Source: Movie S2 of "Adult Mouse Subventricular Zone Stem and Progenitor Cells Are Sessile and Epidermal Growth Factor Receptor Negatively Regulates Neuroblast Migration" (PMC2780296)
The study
The authors use two-photon time-lapse microscopy of acute brain slices from several GFP mouse lines to ask which cell types of the adult subventricular zone (SVZ) and rostral migratory stream (RMS, the path from the SVZ to the olfactory bulb) move. The lineage runs from stem cells to transit-amplifying progenitors to neuroblasts.

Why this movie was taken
Mash1 is a transcription factor used as a marker of transit-amplifying progenitors, so a Mash1-GFP transgenic line was tried as a way to film them. GFP (shown in grey) reports transgene activity; which cell types carry it had to be checked separately. This is one untreated 300 µm sagittal slice from a 1–2 month old mouse, kept in oxygenated artificial cerebrospinal fluid, at the elbow of the RMS. Single panel; stacks of 51 optical sections 1 µm apart, every 3 min. Clock in hr:min, 00:03 to 03:33. No scale bar; field size not stated.

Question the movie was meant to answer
Do Mash1-GFP+ cells in the RMS move, and if so, how and in which directions?

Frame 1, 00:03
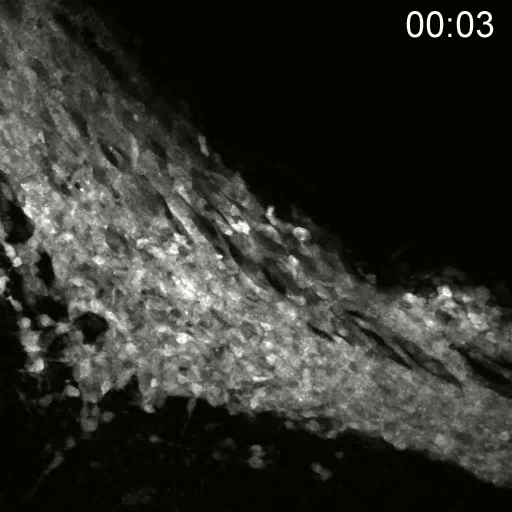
The elbow of the RMS is a crowded corridor where new neurons bend on their way from the SVZ to the olfactory bulb. In the lineage, astrocyte-like stem cells yield transit-amplifying progenitors, which divide quickly and yield neuroblasts. From other work, neuroblasts migrate in chains, sliding along one another inside astrocytic tubes and beside blood vessels: a leading process extends, then the nucleus and soma jump forward. Whether transit-amplifying cells also travel is the open question, and the Mash1 transgene is the proposed way to see them.

At the outset GFP-positive cells pack nearly the whole width of the stream, with brightness varying from cell to cell. Transit-amplifying cells are normally a minority here, so such dense labelling makes me suspect that GFP also marks neuroblasts, through protein outlasting Mash1 or through transgene expression in them; one frame cannot decide. Long unlabelled gaps run parallel to the stream, probably vessels or GFP-negative glia. Cells in the core are too tightly packed to outline well, but along the ragged ventral border rounded, labelled cells sit apart, some with thin processes, and a few lie out in the surrounding parenchyma. These isolated cells and the brightest somata should be easiest to follow. Motion and direction cannot yet be judged.

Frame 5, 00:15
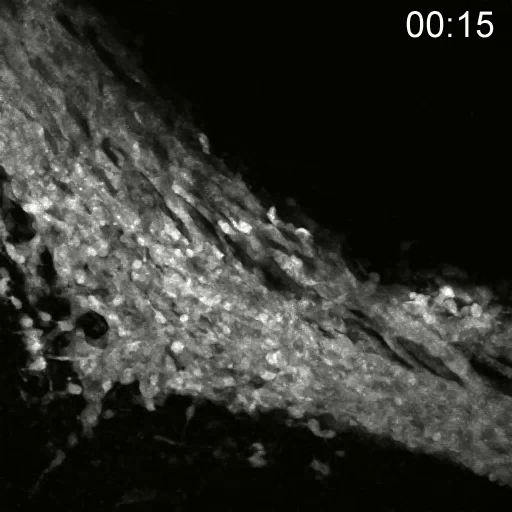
Many GFP-positive cells in the core of the elbow seem already to be on the move, with neighbours changing places within minutes. The mosaic of bright and dim somata in the broad part of the stream is reshuffled almost from one 3-min stack to the next, while the rounded unlabelled hole at the ventral border, the long gaps and the labelled cells out in the parenchyma barely shift. Sideways slice drift therefore cannot explain it, although a slight depth change may, since individual somata look crisper and one long gap opens wider.

Neuroblasts in other slice studies travel tens of micrometres per hour, about a cell body or two in this time, so such turnover fits migration but does not identify the cells. Packing is too dense to follow most somata, and I see no common direction. At the ventral margin a labelled cell now looks stretched and curved along the border, and a thin process lies near the hole, perhaps exploring. The outlying cells stay put, so motility is uneven.

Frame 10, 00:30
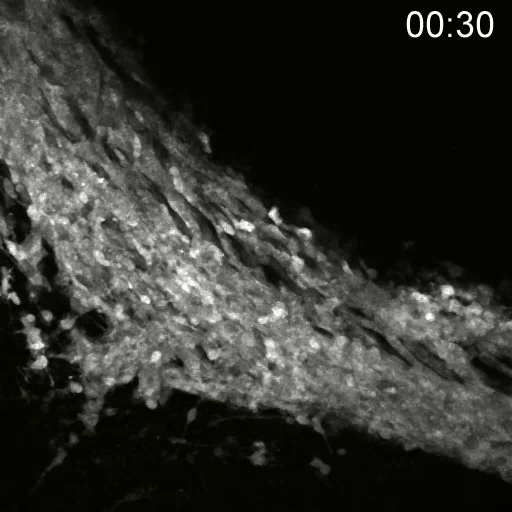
Individual cells in the core now show what lies behind the reshuffling: at least one GFP-positive cell cuts across the stream instead of following it. This unusually bright cell, if I have followed the same one, moves about two cell diameters toward the unlabelled ventral hole by 00:24, becoming briefly elongated on the way, then rounds up and hardly advances. Neuroblasts elsewhere also move in bursts between pauses, spending only about half their time advancing (PMC7556871), but stop-and-go movement alone does not identify the cell.

Bright cells along the dorsal edge stay almost in place throughout, so this is not slice drift, and motility clearly differs between GFP-positive neighbours. At the ventral border, where the curved cell lay, a compact soma now extends a thin process into the parenchyma, probably probing beyond the stream; I cannot be sure it is the same cell. A second, longer process runs from the same spot just below and parallel to the border from about 00:24. The hole stays open, but at 00:30 thin labelled strands show along its stream-side rim, probably processes or slender cells passing over or under it.

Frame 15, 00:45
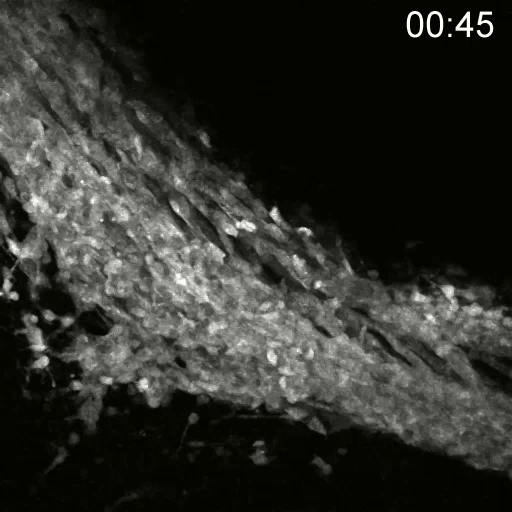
GFP-positive cells keep crossing the stream as well as reshuffling along it. The bright, rounded cell in the ventral core can be followed in every stack and travels about two to three cell diameters in these 15 minutes, reaching the ventral border by 00:45. Most of its advance comes after 00:33, with the soma repeatedly stretching and rounding, while bright cells at the dorsal edge hold position, so it moves through its neighbours rather than with the tissue.

Further along that border, a thin process is replaced from about 00:39 by a wedge-shaped soma with a tapering tip. This would fit a cell body advancing into its leading process, though a soma rising into the imaged depth could look similar. A nearby cell outside the stream rounds up but keeps its process and barely moves.

The strands along the hole's stream-side rim persist to 00:45, now separated by narrow dark slits, while its centre stays unlabelled. Slender cells or processes are therefore probably lying along the hole's edge. Crossing shows that local motility need not follow the stream's axis, but not which lineage stage these cells represent.

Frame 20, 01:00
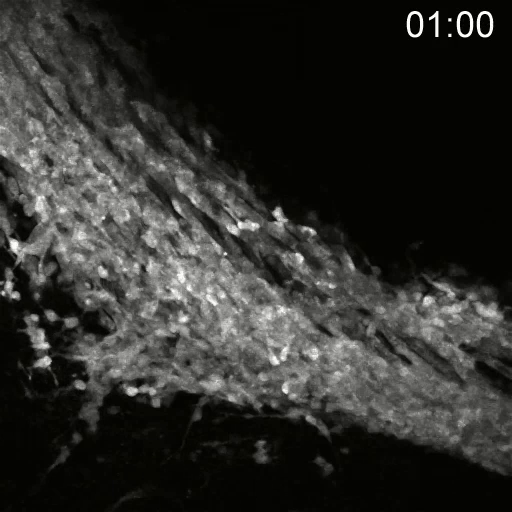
Cells at the ventral border keep changing shape, and one seems to be turning back toward the stream. The isolated cell just outside the border, still rounded at 00:45, stays near it and then elongates by 00:57–01:00, its upper end touching the labelled border while its thin process still points into the parenchyma. If this cell is re-entering, that process is a trailing one, so my earlier reading of it as a probe may be wrong for this cell; net displacement is less than about one soma length. Further along, the wedge-shaped soma narrows into a slender, curved profile, as migrating cells can when squeezing along a surface.

The bright crossing cell, probably the same one, reaches the outer face of the border by about 00:51 and by 01:00 has slid about one cell diameter along it toward the hole, with clearly dimmer rounded cells strung out behind it. Sister cells would usually share GFP evenly, so meeting neighbours fits better than division. Bright cells in the ventral core mostly hold position while reshaping. From about 00:48 a labelled body occupies the stream-side part of the hole and stays there, probably a cell that has moved over or into the gap. The more distant parenchymal cells barely move.

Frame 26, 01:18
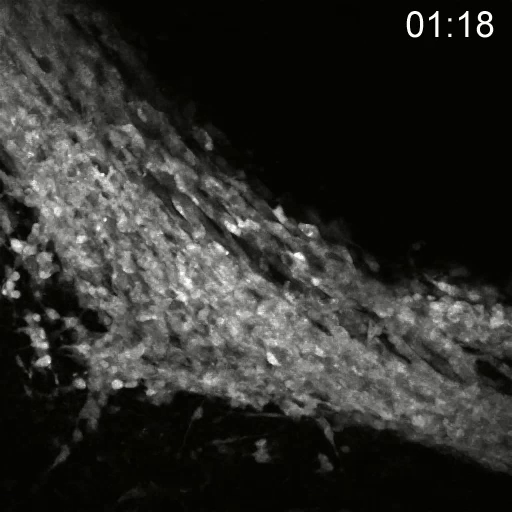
GFP-positive cells at the ventral border keep remodelling, but few travel far. Beside the parenchymal cells near the hole, a broad, forked profile bridging to the stream loses its arms and becomes elongated by 01:15, then a compact clump of rounded somata at 01:18. This could be one cell withdrawing its processes or several overlapping cells separating, and I saw no clear division.

Below the hole, slender processes pointing out of the stream are distinct from 01:03 to 01:12 and then less distinct, perhaps through brief probing or a depth change. The bright cell that crossed the core shifts about one soma length along the border toward the hole by about 01:06, a dimmer neighbour attached behind it, then pauses.

Out in the parenchyma, a dim spindle-shaped cell becomes distinct by 01:18, with a fine process pointing toward the stream, as a migrating cell's leading process would.

The isolated cell has not re-entered: by 01:18 its spindle-shaped soma is again separate from the stream, so my reading of 01:00 as a return was premature. Core neighbours keep reshuffling without a visible common direction, while bright cells at the dorsal edge largely hold their places. The labelled body stays in the stream-side part of the hole, so this is not a momentary narrowing.

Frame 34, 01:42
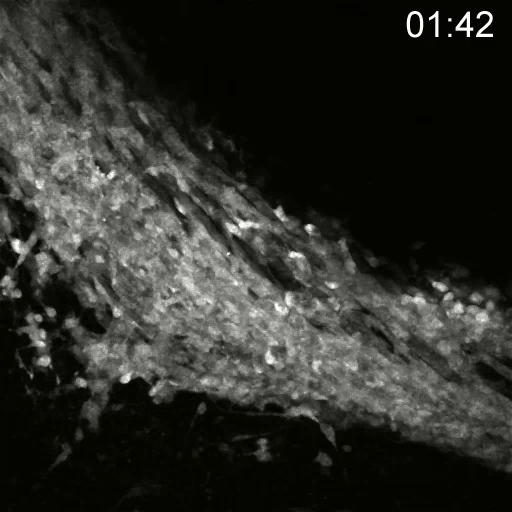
A spindle-shaped GFP-positive cell in the parenchyma now moves toward the stream, the clearest single-cell migration so far. Its soma advances about one and a half cell diameters between 01:21 and 01:30, then holds still to 01:42, while a fine process ahead of it reaches almost to the ventral border. A leading process laid down first, then a jump of the soma and a pause, is how migrating neuroblasts move elsewhere, although shape cannot fix its identity.

Around the hole, movement stays local. By 01:33 a bright, rounded soma has appeared at the stream-side edge. It creeps a fraction of a soma length, while a slender process reaches into the stream from about 01:39; it may be using the rim as a guide or may have come up from another depth.

The bright cell on the ventral border elongates from about 01:27 and edges up to one soma length away from the parenchymal cluster, reversing its earlier shift, so its movement is exploratory rather than persistent. The isolated cell rounds up, with its process still pointing outward, and nudges toward the stream without joining it.

Among the clustered parenchymal cells, one now looks stretched. The brightest dorsal cells beside the long gaps still hold position. None of this reveals lineage stage.

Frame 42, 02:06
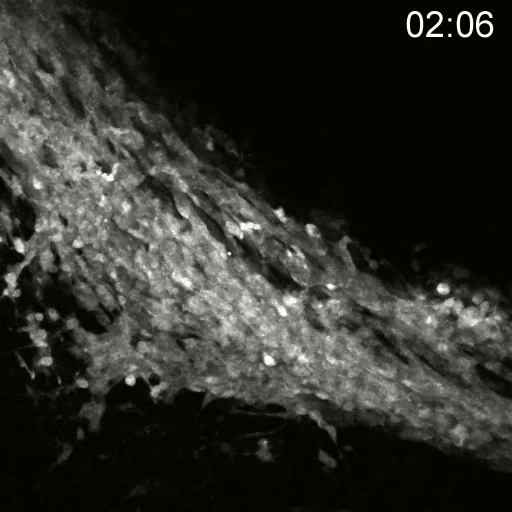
The spindle-shaped parenchymal cell makes a second jump: after standing still, its soma moves about one cell diameter toward the stream by about 01:57 and pauses again, along a curved process that now meets the ventral border. Repeated jumps in one direction make this directed migration rather than wandering.

GFP-positive cells along the stream side of the hole are now strung out lengthwise, as if gliding in parallel along its rim. The bright soma there is lost from view by about 01:51, having moved on or left the imaged depth. From 01:54 its neighbours appear as elongated profiles with narrow dark slits between them, clearest at 02:06. Chain-like sliding would produce this, though a slightly different depth could too, and I see no net direction.

The isolated cell has probably rejoined the stream after all: where it stood apart at 01:42, a wedge now merges with the border, with a short tip still pointing outward. That favours the trailing-process reading, if it is the same cell.

At the dorsal edge farther along the stream, one bright cell changes from oval to round by about 01:57, perhaps between bursts of movement or before division, but I see no division. The bright ventral core cell hardly moves while dimmer neighbours reshuffle, so motility remains uneven.

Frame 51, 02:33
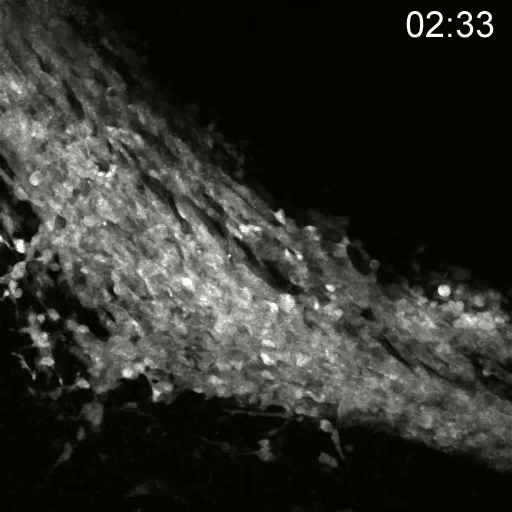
The spindle-shaped parenchymal cell keeps closing on the stream: between about 02:12 and 02:30 its soma advances roughly one and a half cell diameters along the curved process, which shortens ahead of it as the cell nears the ventral border. Nothing is left behind in its track, so the whole cell is moving rather than just growing a process.

Farther along that border, the slender, curved profile resolves into more than one cell. By 02:27–02:33 a round soma lies against the stream and a separate spindle-shaped cell hangs just below it, with the thin process running out from the lower cell.

GFP-positive cells beside the hole do not stay lined up: the elongated profiles along its rim loosen by about 02:15. From 02:21 the hole is more open, and slender cells with narrow dark slits now lie just inside the stream past its end. They may have glided on or sunk out of the imaged depth, so my chain-like reading at 02:06 is weaker. The isolated cell's outward tip is no longer distinct.

The bright core cell stays in place while dimmer neighbours reshuffle, which argues against tissue drift. The round dorsal-edge cell has stayed round for over half an hour without visibly dividing.

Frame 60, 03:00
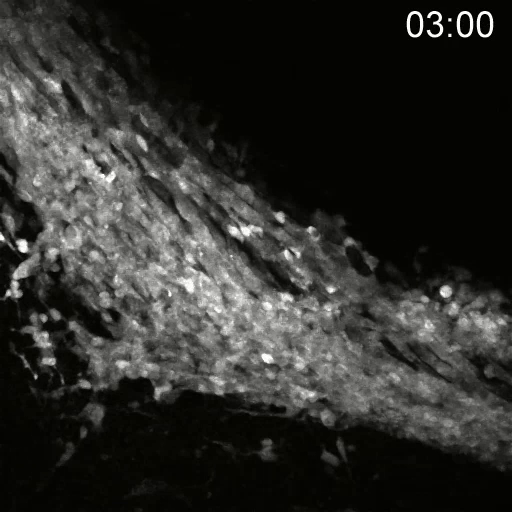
The spindle-shaped parenchymal cell reaches the stream: after a pause below the ventral border it shrinks to a short spur by 02:51 and is no longer seen outside by 03:00, so it has probably slipped in among its neighbours. Labelled cells can therefore join the stream from the surrounding tissue.

Farther along that border, the round soma settles against the stream, while the spindle-shaped cell and its thin process stay in the parenchyma, now separated from it by a gap with at most a fine strand. Nearer the hole, the bright cell that earlier crossed to the border moves about one soma length back into the stream and flattens, so its path has doubled back. Along the hole's stream-side rim elongated profiles give way to rounder somata by about 02:51. This would suit cells pausing between bursts, although depth changes could contribute. Beside the parenchymal cluster, one labelled profile becomes smooth and elongated toward the stream.

The bright ventral core cell reshapes without travelling. The round dorsal-edge cell has now stayed round for about an hour without dividing, so mitosis looks less likely than a pause or an unhealthy cell. Uneven, multidirectional motility persists, but lineage stage remains unresolved.

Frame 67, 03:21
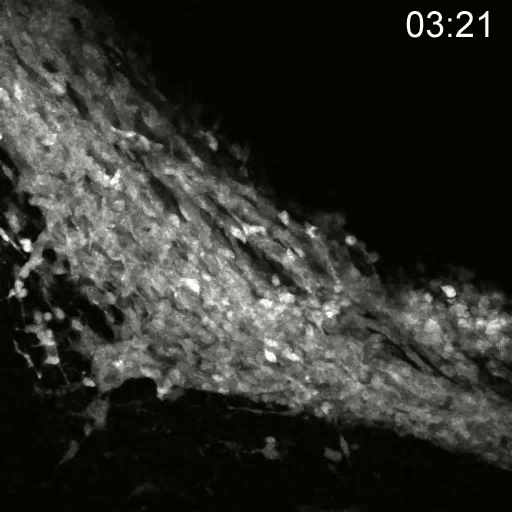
GFP-positive cells are still changing shape and place independently, and the round dorsal-edge cell now ends its long pause. It stays rounded until about 03:06, then looks drawn out from 03:09 to 03:15 and is pointed at one end by 03:21. A cell regaining polarity before moving would look like this, so my suggestion that it was unhealthy weakens, though it has barely travelled.

At the ventral border, the round soma flattens into the stream while the spindle-shaped cell and its thin process stay below in the parenchyma, as two separate cells should. Near the parenchymal cluster, the smooth profile remains joined to the stream but becomes narrower, and a rounded gap opens beside it, perhaps as neighbours rearrange.

The bright ventral core cell stays in place, and two bright neighbours now lie close by. They brighten gradually, one from about 03:06 and the other from about 03:15, so cells arriving or rising into view explain them better than a division at 03:21. The whole field steps sideways by a small fraction of a soma at 03:21, so the sudden change of texture in that stack is not a burst of migration. Motility still shows no common direction.

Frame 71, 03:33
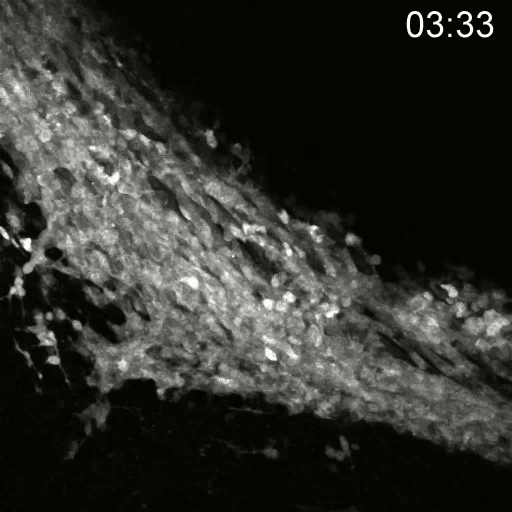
GFP-positive cells keep remodelling to the end, but some of the change now comes from a shift in depth. In the parenchyma below the ventral border, one labelled cell loses its upper bulge and shows a longer continuous process from about 03:24–03:27, while its soma stays put. Pieces of that process were already visible, and the process lying along the border fades at the same time, so a new plane probably reveals a pre-existing process; I cannot claim that it grew.

Beside the hole, slender cells separated by a dark slit persist from 03:24, and a rounded labelled cell now occupies the far end of one long gap, either sliding in locally or coming into view. The dorsal-edge cell stays elongated, with a bent, tapering end, without travelling far. The bright neighbours of the ventral core cell remain beside it, so they are lasting cells rather than a momentary appearance, but where they came from is not shown.

Over the whole movie, many GFP-positive cells move locally and in several directions while others stay put. This does not show that transit-amplifying cells migrate: the dense labelling may include neuroblasts, and separate marker staining is needed.

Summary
New neurons leaving the SVZ turn at the elbow of the RMS. In other studies, neuroblasts move by extending a leading process and then pulling the nucleus and soma forward, often in chains. Here GFP-positive cells fill almost the whole stream from 00:03, and core neighbours reshuffle by 00:15, while dorsal-edge cells and unlabelled gaps largely hold position. One bright cell crosses from the core to the ventral border (00:15–00:51), slides along it toward the hole, reverses (01:27–01:48) and sinks back into the stream by 03:00. A labelled body settles in the stream-side part of the hole from 00:48. The clearest migration is of a spindle-shaped cell in the parenchyma: from about 01:18 to 02:51 it follows its own leading process in jumps and pauses and joins the stream. An isolated cell has probably also rejoined by 02:06. Profiles align beside the hole at 02:06, but no lasting chain forms. One bright core cell reshapes in place from 00:45 to 03:33. A dorsal-edge cell is round from 01:57 to about 03:06, then elongates. A small field step at 03:21 and a depth shift after it blur the last stacks.

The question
Yes, many Mash1-GFP+ cells move, by short bursts, pauses and shape changes. Their directions are mixed. Among bright cells matched over 18 minutes, about one in six moved more than a cell diameter, mostly along the stream's axis and in both senses; parenchymal cells matched the same way almost never did. More of these displacements pointed toward the upper limb of the elbow, but the slower dorsal edge showed the same bias, so I do not read it as a true flow. Others crossed the stream (00:15–00:51), ran back and forth along the ventral border (00:51–01:48) or entered from the parenchyma (01:18–02:51). I see no common flow toward the olfactory bulb. Crowding prevents tracking most cells, and without a scale I give distances only in cell diameters. The movie does not show whether transit-amplifying cells move: the labelling is too dense for that population alone. In another Ascl1 (Mash1) lineage line, labelled cells in the SVZ and RMS soon include doublecortin-positive cells (PMC3069117), so the movers may be neuroblasts.

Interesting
First, several of the brightest cells stay put while dimmer neighbours reshuffle (00:45–03:33). Bright cells could be nearer active Mash1 expression, and dimmer movers could be neuroblasts that inherited GFP. Confidence is low, because one of the brightest cells crossed the stream and bright cells are easier to follow. Staining the filmed slice for Mash1, doublecortin and Ki67, then matching cells to tracks, would test it.

Second, a labelled cell outside the stream moves into it, covering about four to five cell diameters in roughly an hour and a half, in jumps of one to one and a half diameters. It could be a strayed neuroblast returning to its chain, perhaps drawn by contact or by cues from the stream. I am confident of the movement, not of the cause or identity. Sparse labelling with doublecortin and vessel markers would help.

Third, one dorsal-edge cell stays round for over an hour, then elongates without visible division. It could be pausing and repolarising. I am confident of the shape change, but not its cause; a centrosome or chromatin reporter would distinguish repolarisation from stalled mitosis.

